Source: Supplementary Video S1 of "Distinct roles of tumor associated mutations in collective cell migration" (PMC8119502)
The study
The authors plate cells as a small drop on collagen IV-coated glass, giving a roughly circular sheet surrounded by empty space, with no scratch or barrier removal. They film the sheet edges and use automated image analysis (edge tracking and particle image velocimetry) to measure how cells of different tumour-forming ability move as a group.

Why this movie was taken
It is the first comparison in the paper, between two cell lines. Left panel (label 10A): MCF10A, non-tumorigenic mammary epithelial cells. Right panel (label 231): MDA-MB-231, metastatic breast cancer cells. No drug is added; each line is in its own serum-containing medium. Imaging is label-free phase contrast with a 10x objective, so grey levels do not report any marker. Each panel shows part of a sheet edge, with cells at the top and empty space below. One image every 3 min for 12 h; clock in HH:MM. Scale bars 100 µm.

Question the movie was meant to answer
How do the cells and the leading edge of each sheet move over 12 h, and do the two lines differ?

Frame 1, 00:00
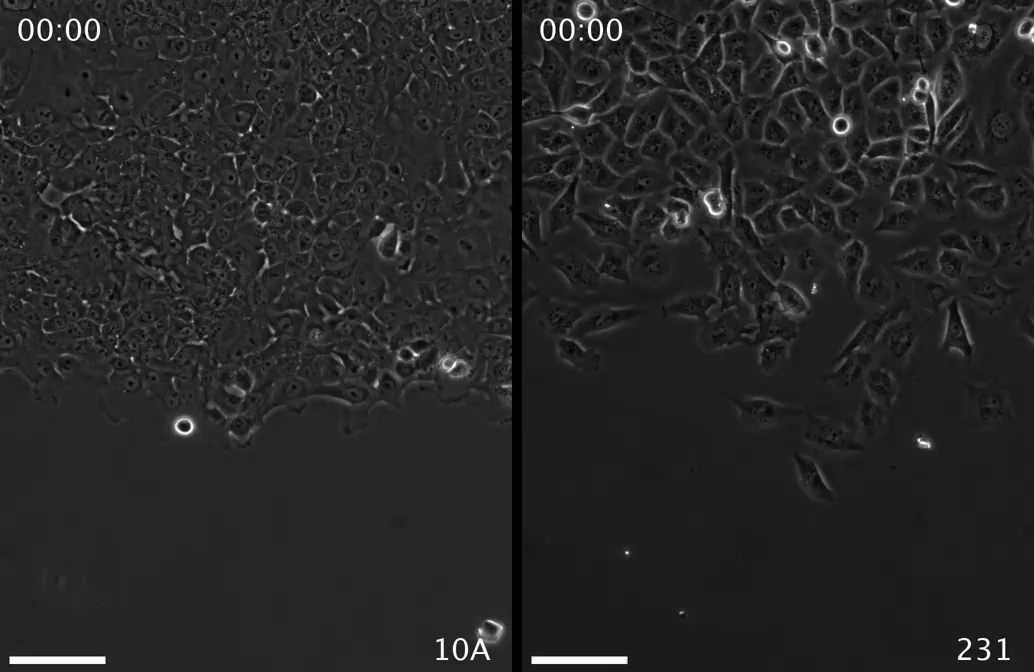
Two breast epithelial lines face open collagen IV-coated glass, and the film asks whether each advances as a joined sheet or as separate cells. In other work, MCF10A cells couple through E-cadherin junctions tied to actin, so edge cells that push out Rac/Arp2/3-driven lamellipodia and grip the matrix through integrins can pull on the cells behind them. MDA-MB-231 cells, by contrast, are known to lack E-cadherin and to be mesenchymal, so each should steer largely by itself. Phase contrast reports none of these molecules, only cell shape and thickness.

At the start, the MCF10A cells form a tightly packed, nearly gap-free layer that ends in a continuous margin. Cells along that margin already spread thin, broad lamellae onto the bare glass, with one arc-shaped stretch that may be under tension from a shared actin cable. The MDA-MB-231 cells pack polygonally in the interior, but toward the front they become spindle-shaped or triangular, gaps open between them, and several lie fully detached ahead of the rest, so this line has no single edge. Bright round cells in both panels are probably dividing, dying or loosely attached. One frame gives no speed or direction, so the difference so far is in cohesion.

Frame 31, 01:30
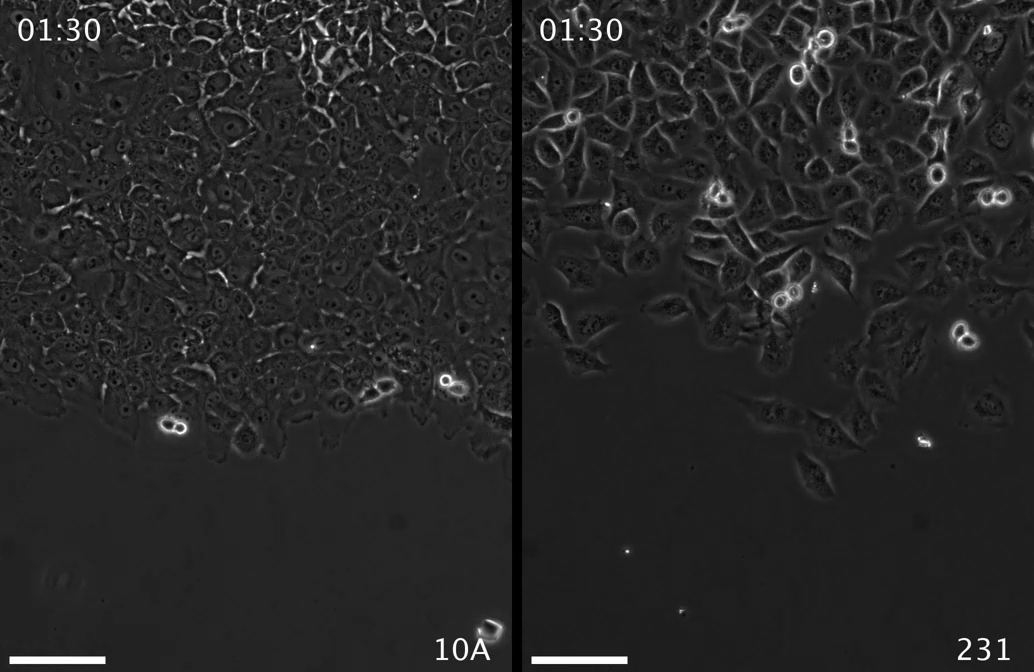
The MCF10A sheet advances as one joined margin, while the MDA-MB-231 front hardly gains ground. Along most of their edge, MCF10A cells extend broad, ragged lamellae and carry the margin outward by about 20 µm on average, between roughly 5 and 35 µm along its length, without opening gaps and reaching a rounded cell that had sat just ahead. Protrusions now break up the smooth arc, so any actin cable there does not stop the cells beneath it from protruding. Toward the rear, cell borders brighten from about 00:50; cells there are probably thickening or loosening contacts, or denser tissue is moving into view.

MDA-MB-231 cells reshape and shuffle locally, but the foremost detached cells stay nearly in place, so lacking cohesion does not yet mean faster spreading.

Many of the round cells prove to be mitotic. A triangular MDA-MB-231 cell near the front retracts and rounds by 00:30, then is a doublet by 01:15; others there divide too, as does the rounded MCF10A cell at the margin. Mitotic rounding, driven by cortical actomyosin, probably pauses migration in these cells.

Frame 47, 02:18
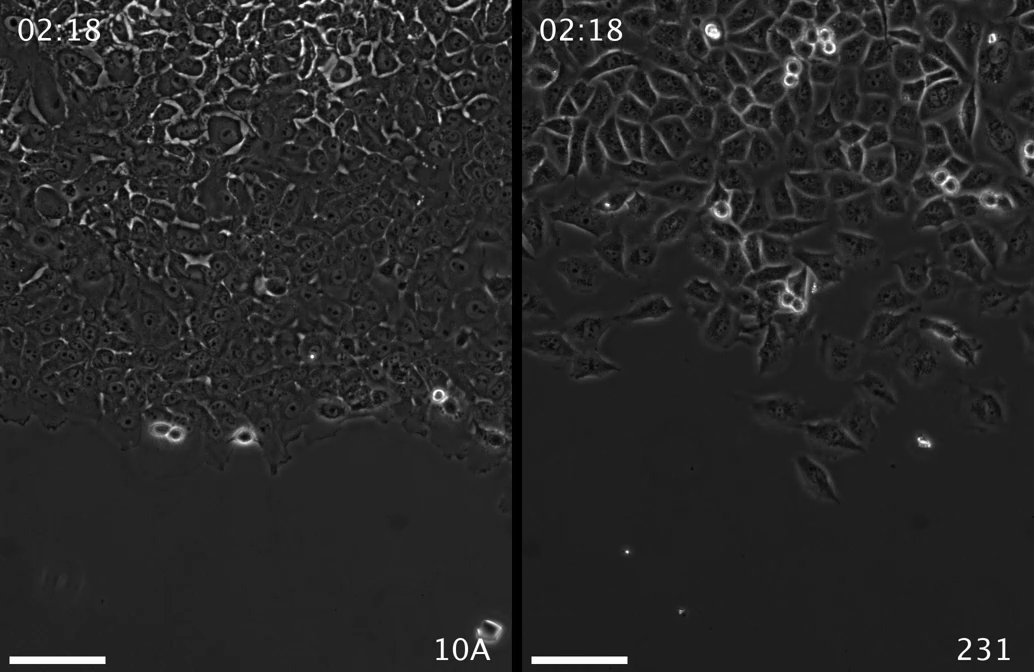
Daughter cells are flattening back into both populations, while MCF10A still gains ground as a unit and MDA-MB-231 mostly rearranges in place. The MCF10A margin creeps out by roughly another 10–20 µm, still continuous, with thin lamellae passing around the dividing pair at the edge. A second pair just behind the margin spreads and rejoins the sheet, whereas a flat edge cell pulls in and rounds up by 02:18, probably entering mitosis. Its neighbours stay connected around it, so one cell's pause does not break the front. Bright borders now reach further forward from the rear, which suggests that cell shape or contacts are changing deeper in the sheet.

In MDA-MB-231, a rounded cell divides between 02:03 and 02:09. The detached pair near the front respreads from about 01:45 into two spindle-shaped daughters, probably as integrin adhesions re-form and cortical tension falls. The foremost cell barely moves, so shape change still yields little net migration.

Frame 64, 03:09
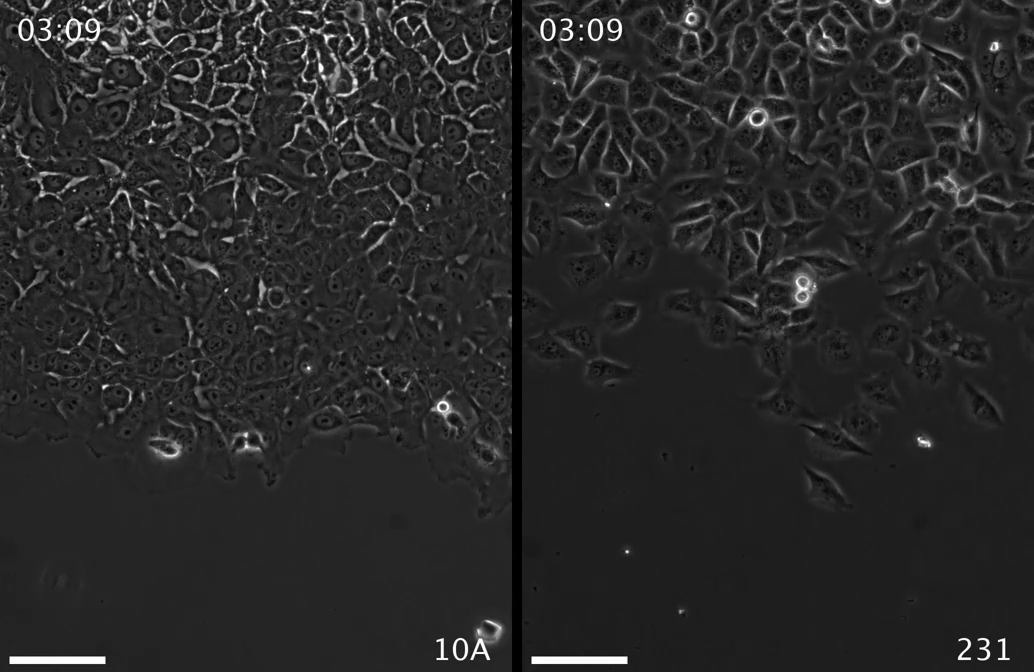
The MCF10A margin keeps advancing while a cell within it divides, so mitosis at the edge does not uncouple the sheet. The edge cell that had rounded by 02:18 splits between 02:42 and 02:51, confirming the suspected mitosis, and the older pair beside it continues to flatten. Neighbouring lamellae still bridge both sites, and the margin gains roughly another 10–20 µm, with ragged protrusions. Bright borders now reach the rows just behind the margin, some linked into star-like or strand-like patterns. Cells may be thickening at contacts or pulling on one another, though phase contrast cannot measure tension.

In MDA-MB-231, an elongated cell beside the recent daughter pair rounds up between 02:27 and 02:42 and is a doublet by 03:09, while that earlier pair respreads. An interior cell also rounds by 02:51 and has not yet divided. Near the front, some cells lengthen into spindles, but the foremost shifts only about 10 µm; polarised shape still does not produce sustained advance.

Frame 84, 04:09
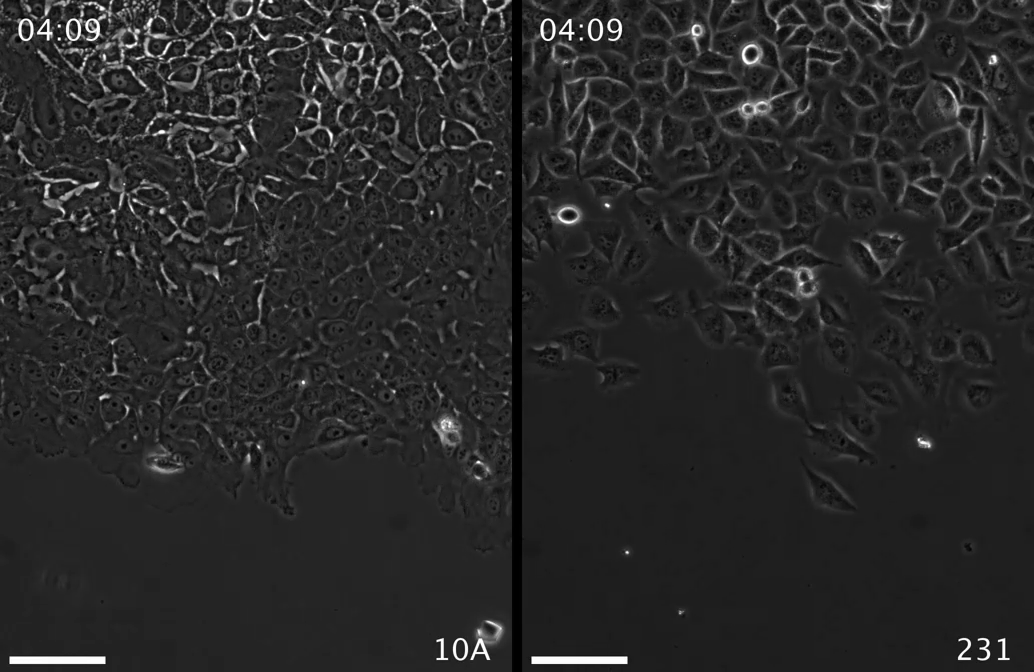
The MCF10A sheet keeps advancing while adding cells. Its margin gains about 20 µm on average, most clearly (roughly 30 µm) at a pointed protrusion flanked by a smooth concave arc, a shape that could mean one cell is leading against edge tension. The newer daughter pair has largely respread, whereas the older pair loses its two separate outlines and by about 03:30 forms one bright, lens-shaped body; the daughters may overlap or may not have separated fully. A cell deeper in the sheet draws in by 03:30, is a doublet at 03:39 and has flattened by about 04:00, a rapid division. Bright borders do not keep spreading forward as earlier notes suggested: they fade in several middle rows, so those cells have probably flattened again.

In MDA-MB-231, the rounded interior cell splits between 03:18 and 03:30, and two more cells draw in from about 03:50: one is a sphere by 04:03, the other still an oval at 04:09. One spindle cell stretches a long tail, then retracts it by 04:09 as its body shifts about 30–40 µm, probably by actomyosin contraction releasing rear adhesions. A detached cell instead loses its spindle shape, and the foremost stays put: individual motility, little frontal gain.

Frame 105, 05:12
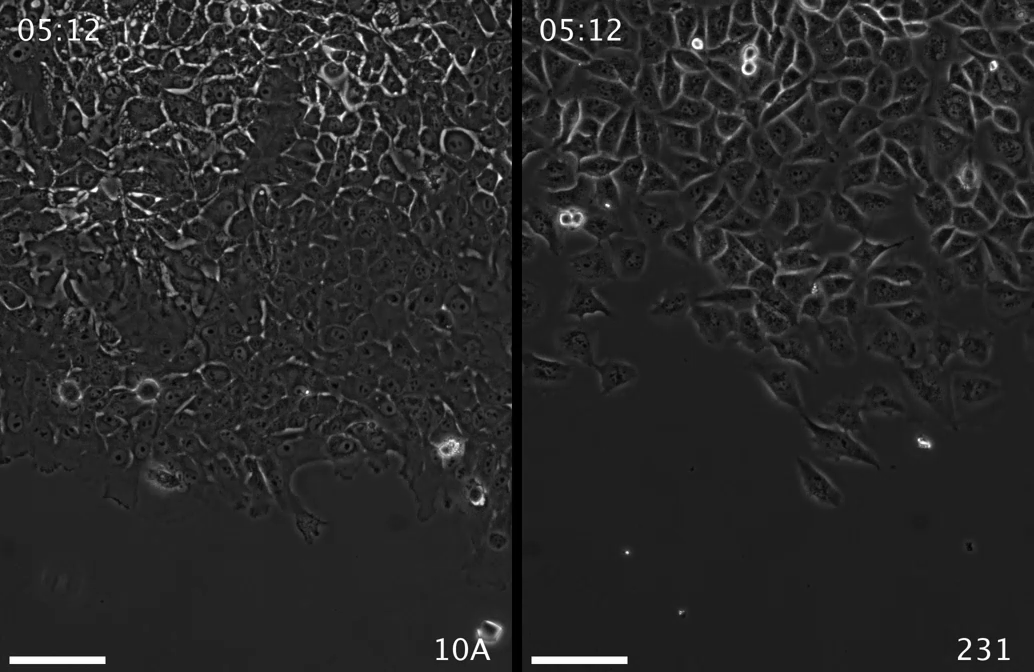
The MCF10A margin now advances unevenly but stays joined: the pointed protrusion gains about 30 µm while the concave edge beside it lags, deepening into a bay between two forward-reaching stretches. That shape fits locally stronger lamellipodial pulling, with the bay probably held back by contractile actin or fewer protrusions. Elsewhere the edge gains roughly 10–20 µm. Two cells behind the margin round up between 04:42 and 05:00, probably entering mitosis, and neither has divided by 05:12. Their neighbours keep the layer closed.

In MDA-MB-231, two round cells, one interior and one near the side of the front, divide between 04:30 and 04:42. Two earlier doublets flatten over the same period, so cells keep returning from division to a spread shape. Two touching cells at an interior gap separate, one drawing out a thin process, and neighbours shift into the space. This motility rearranges the interior, while the foremost cell shortens and stays nearly in place.

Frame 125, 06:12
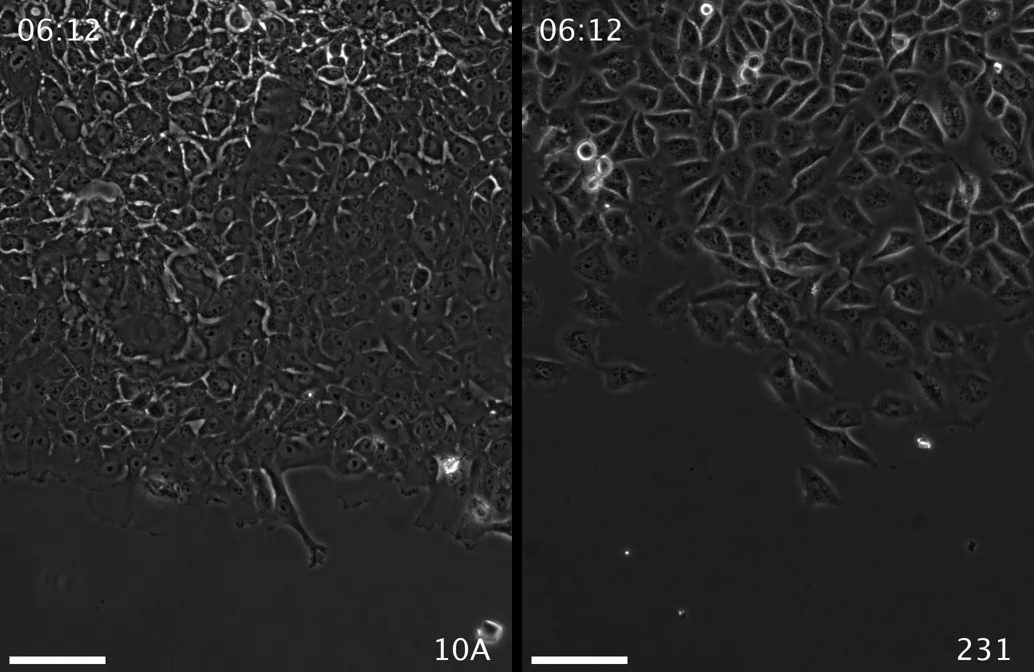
The MCF10A sheet now pushes a stretched leader-like cell ahead while staying joined to it. The pointed protrusion's tip gains another 30–35 µm and its base narrows into a long stalk, so the tip is probably advancing faster than the body and followers can. The bay beside it keeps a smooth inner edge, but a thin, ragged lamella now reaches into it from the far side, so spreading there probably offsets any contractile restraint. Other edge cells also send faint lamellae outward. Both rounded cells behind the margin were mitotic: one cleaves around 05:21, the other by 05:42, and both daughter pairs flatten back into the layer by 06:12.

In MDA-MB-231, the doublet near the side of the front respreads within minutes, by 05:21. Just behind it, another cell rounds by 05:33 and splits by about 06:03, while its neighbour rounds up. Another interior doublet stays round throughout, so respreading time varies, or those cells adhere poorly. The foremost cell broadens in place, again without sustained advance.

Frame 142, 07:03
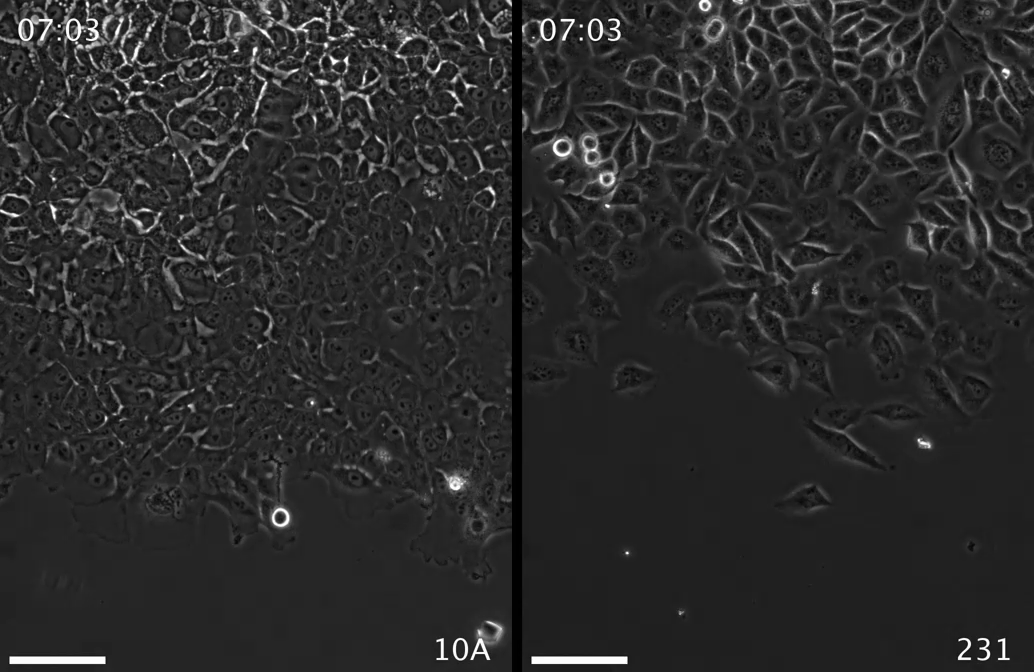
The pointed MCF10A leader-like cell abruptly gives up its lead: between 06:30 and 06:36 its long stalk collapses into a bright, round body centred roughly 70 µm back along the stalk from where its tip had reached, a loss of about 50 µm of outward reach. It is probably entering mitosis, losing matrix adhesions while cortical actomyosin tension rises. It stays round and undivided at 07:03, so detachment or early death is not excluded. A thin strand, probably a retraction fibre, still joins it to the sheet. The bay loses its stretched flank, while beside it a ragged lamella gains about 30–40 µm. The sheet therefore advances through several edge cells, not one fixed leader.

In MDA-MB-231, the round cell near the side of the front divides between 06:45 and 06:54, and a neighbour that had been drawing in becomes a sphere by 06:51. Of the doublet beside them, one daughter flattens while the other remains a small bright sphere. The persistent interior doublet finally respreads, weakening the idea that it adhered poorly. The foremost cell re-forms a spindle roughly parallel to the front and shifts only about 20 µm, changing polarity without real outward progress.

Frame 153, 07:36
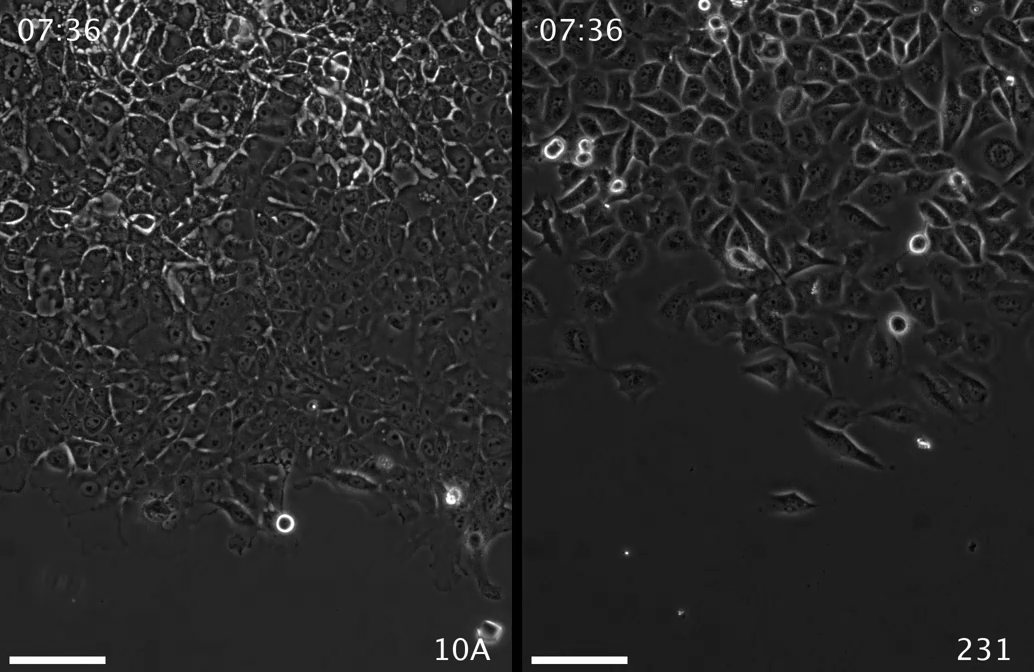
The stalled MCF10A leader-like cell stays rounded while its neighbours carry the advance. It is still a single sphere at 07:36, about an hour after rounding. Prolonged mitosis remains possible, but without cleavage, detachment or early death is still open. Its strand still tethers it to the sheet, and it drifts only a few micrometres. The ragged lamella on the far side of the bay narrows into a point reaching roughly 20 µm further out, probably Rac/Arp2/3-driven protrusion concentrating at a new tip. Other parts of the margin gain little.

In MDA-MB-231, the cell beside the recent doublet, a sphere since about 06:50, lengthens into an oval between 07:30 and 07:36, probably entering anaphase. Two spread cells nearer the front round up between about 07:18 and 07:30, probably as mitotic cortical tension rises and adhesions are released. The doublet has not respread. The foremost cell thins into a spindle and slides about 10–15 µm along the front, mostly sideways, so its motility still adds little outward gain.

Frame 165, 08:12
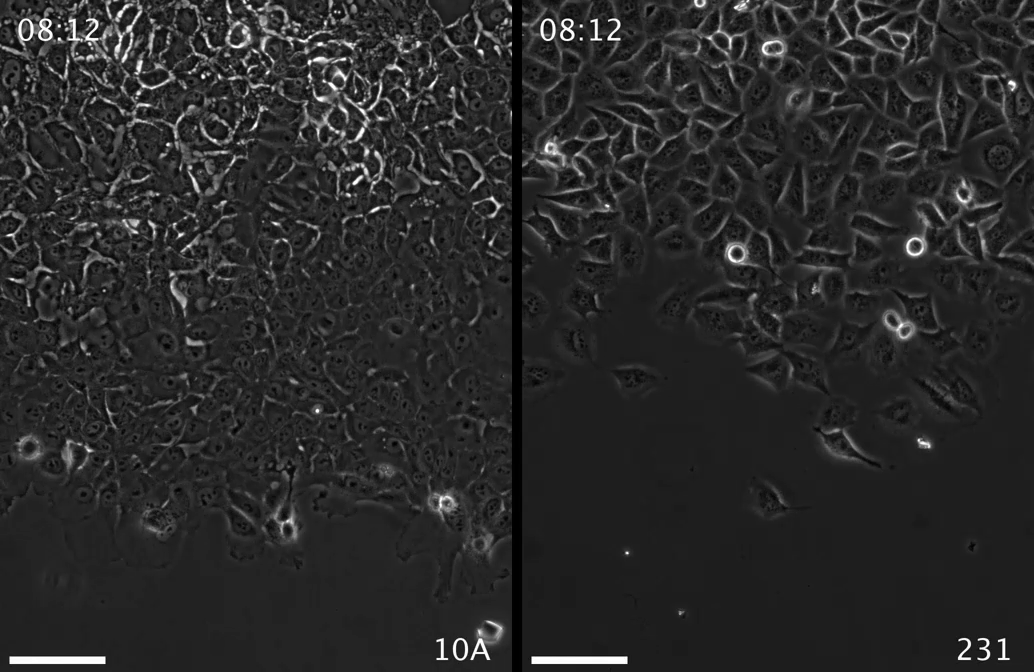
The stalled MCF10A leader-like cell was in mitosis after all, which rules out early death: it elongates by 07:51–07:54 and is two spheres by 07:57–08:00, roughly 80 minutes after rounding. It divides in line with its tether to the sheet. In HeLa cells on patterned adhesive surfaces, retraction fibres help set the spindle axis [PMC4910015], so that may apply here. By 08:12 the daughters are flattening, probably as cortical tension falls and integrin adhesions re-form. A thin lamella lies ahead of them, but one was already there while the cell was round, so it may belong to the flat neighbour beside them. The formerly smooth bay edge also turns ragged as its cells protrude, and the lamella beyond it widens, so any contractile restraint there is weakening. Another cell just behind the margin rounds by about 07:54.

In MDA-MB-231, the oval cell divides by 07:42, and both it and the neighbouring doublet have largely respread by 08:12. One round frontal cell cleaves between 08:00 and 08:06, while its companion stays undivided. The foremost cell shifts about 20–25 µm sideways, trailing a thin process, again without outward gain.

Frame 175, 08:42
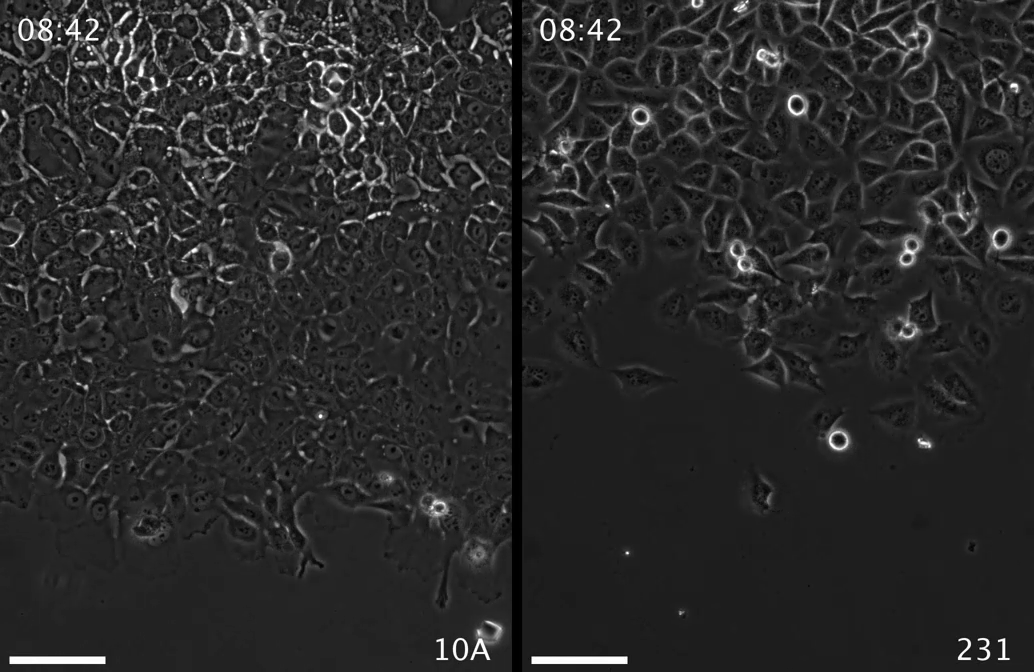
Mitosis now returns an MCF10A edge cell to the advance, while in MDA-MB-231 it takes migrating cells out of action. The daughters of the former MCF10A leader flatten within about 30 minutes of cleavage, and from 08:33 the outer one sends out a protrusion that forks by 08:42 and reaches roughly 35–40 µm beyond where they had sat. Probably, falling cortical tension and renewed integrin adhesion let lamellipodia restart at the old leading site. Beyond the bay, the broad lamella thins to a narrow stalk whose tip gains only about 10 µm, while the cell beside it looks rounder, perhaps pulling in before division. The rounded cell just behind the margin cleaves around 08:18–08:24 and has flattened by 08:42, with the layer still closed.

In MDA-MB-231, two round cells divide between 08:21 and 08:27. A detached spindle cell near the front retracts its tail and becomes a sphere over 08:12–08:27, and three others round up by 08:42, probably entering mitosis. The foremost cell withdraws its trailing process and compacts without moving outward.

